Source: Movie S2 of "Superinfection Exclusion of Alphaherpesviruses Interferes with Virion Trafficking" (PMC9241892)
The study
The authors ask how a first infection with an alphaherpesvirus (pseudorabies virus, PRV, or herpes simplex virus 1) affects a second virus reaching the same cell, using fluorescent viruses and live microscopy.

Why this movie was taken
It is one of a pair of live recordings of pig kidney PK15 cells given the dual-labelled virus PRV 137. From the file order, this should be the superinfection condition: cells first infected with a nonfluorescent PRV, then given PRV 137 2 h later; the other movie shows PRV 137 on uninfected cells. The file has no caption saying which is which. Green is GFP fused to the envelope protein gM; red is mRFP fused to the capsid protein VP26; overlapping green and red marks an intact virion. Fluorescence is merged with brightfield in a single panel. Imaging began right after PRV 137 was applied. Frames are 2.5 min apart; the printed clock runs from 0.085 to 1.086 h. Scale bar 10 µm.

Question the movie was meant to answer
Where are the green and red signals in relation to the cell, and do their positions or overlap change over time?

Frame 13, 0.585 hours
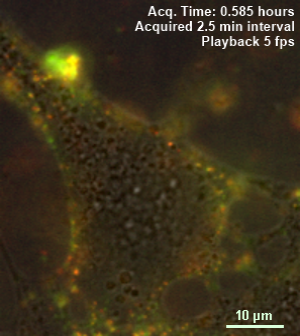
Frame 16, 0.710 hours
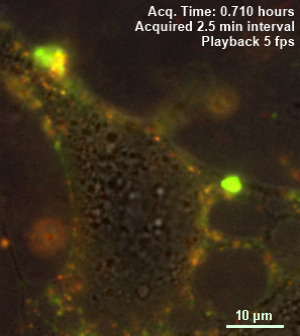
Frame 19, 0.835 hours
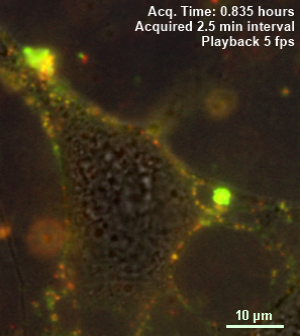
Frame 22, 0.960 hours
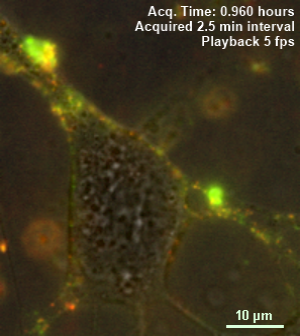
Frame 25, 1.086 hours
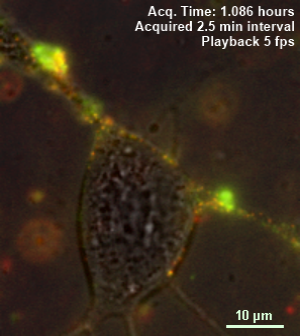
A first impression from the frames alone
Surface virus clears from the free edges and gathers at the two poles. Frames show puncta along the lower free margin and the large opening's border around frames 18-20. By frames 22-24 those sides are smooth, dark and mostly bare, while dual-labelled puncta crowd the neck and the extension beside the gM-rich body. Passive pooling on shrinking membrane would explain crowding at the poles, but less easily the near-clearing of the sides. Inference: multivalent virions may crosslink surface proteins that cortical actomyosin flow sweeps into caps. If so, the held virus is not simply stuck in place but sorted, which could remove it from sites of productive entry or carry it to cell contacts.

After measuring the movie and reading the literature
Apparent virus clearing from edges of rounding cell
In one virus-coated pig cell that rounds up, the two lower sides look bare, but much of that is a dark brightfield shadow over virus that is still there, and a sweep of virus toward the cell's ends could not be shown.

First, what cannot be tested: this is one cell, in one focal plane, with no membrane dye and no inhibitor, and the only other movie shows a cell that does not round. Cause is therefore untested.

The cell rounds during the hour. By frames 22-25 its neck and right junction carry bright dual-coloured virus, and two lower sides look dark and smooth. Two of its three traced free sides look cleared.

Much of that look is optical. Blue in this merge is almost pure brightfield, which enters red and green with a slope of about 0.9. As the cell rounds, a brightfield shadow near black appears on both lower sides. In the raw merge, left-edge contrast drops from 21.7 in frame 18 to -5.5 in frame 23 and 6.8 in frame 25; with brightfield subtracted it goes from 29.8 to 19.9 and 22.0. On the lower right, raw contrast falls from 36.0 to 2.0 by frame 25, corrected from 41.4 to 29.9. So none of the three sides is bare. Lower-right puncta drop from 4 to 1 around frames 20-21 and number 5 in frame 25, with blur then sharpening, which suggests a focus change. The upper-right side is unchanged at 42.9 and 44.9.

Delivery to the neck is not seen. As the neck halves in width, signal per length falls. The green knot there is present at frame 16 and barely brightens. The bright lower-right punctum drifts slightly away from the right junction. Lower-left virus rides an arm that withdraws.

Some measurements go the other way. The left red-positive fraction falls from 0.53 to 0.33, lower-right red halves, neck red per area rises, and windows at both poles gain total signal. At the neck the gain follows window area; at the right junction it rises unevenly from 60k to 83k, and I have no membrane measure to say whether that is crowding, arrival of new virus or sliding.

The likeliest account is shape change, shadow and focus, with ordinary retention on arms next. Active capping is not supported but not excluded.

The paper reports virus at the boundary, and Fig. 3D at 60 min pictures this uneven cell without comment. The nearest opened paper tracks papillomavirus carried along retraction fibres by actin flow; surfing is reviewed for herpes simplex. A limited search found no capping of incoming herpesvirus, and this movie does not show it.

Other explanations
(a) Active capping of crosslinked virus by actomyosin flow, about 6%. For: two-pole end state, 2 of 3 sides dimmer, junction window 60k to 83k. Against: no pole-ward streaks in the edge kymographs, neck signal per length falls, 1 of 3 free sides does not dim. Needed tests (myosin or Src inhibition, membrane dye, monovalent label) cannot be run on this file.
(b) Virus kept on, or sliding along, attached retraction arms, about 15%. For: arms hold puncta in frames 19-24, right junction signal rises. Against: no tracks, no membrane marker. Ordinary, and compatible with the best explanation.
(c) Detachment, uptake or bleaching, about 4%. For: part of the edge signal is lost. Against: interior red puncta stay at 0 (1 in frame 25), upper-right signal holds. Local release is not excluded.

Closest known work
Nearest, opened: PMC2518865. HPV-16 particles on filopodia and retraction fibres are carried to the cell body by actin retrograde flow, stopped by blebbistatin. Same: surface-bound virus on retraction fibres. Differs: tracks and drug tests, another virus, motion toward the body, not two poles. What is left as new here: nothing that is shown.
PMC9241892 (opened): same movie; peripheral retention only.
PMC3185702 (opened): review; HSV-1 virions surf along protrusions.
PMC12849310 (opened): in detached Dictyostelium, cortical actomyosin flows while surface beads and a membrane marker stay put; other organism.
PMC4810564 (opened): exclusion timing; passages read do not treat virion position.
PMC1950497 (abstract only): antibody-induced capping of RSV antigens.

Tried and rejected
Edge kymographs, normalised and absolute: no pole-ward streaks, but 2.5 min steps could miss fast sliding. Left-edge red in frames 16-21 is an unclean baseline because the halo of an out-of-focus red particle near x45, y240 touches it. Raw colours are not comparable between frames because the background shifts (green 5th percentile 33, 25, 23 in frames 22, 23, 25). The first puncta count used a permissive threshold; repeated at four thresholds, left and lower-right counts in frame 25 are not below frame 18 except left at the top threshold (3 to 2). Pole windows are confounded by usable area. Texture-based cell area was not used: not a membrane measure.

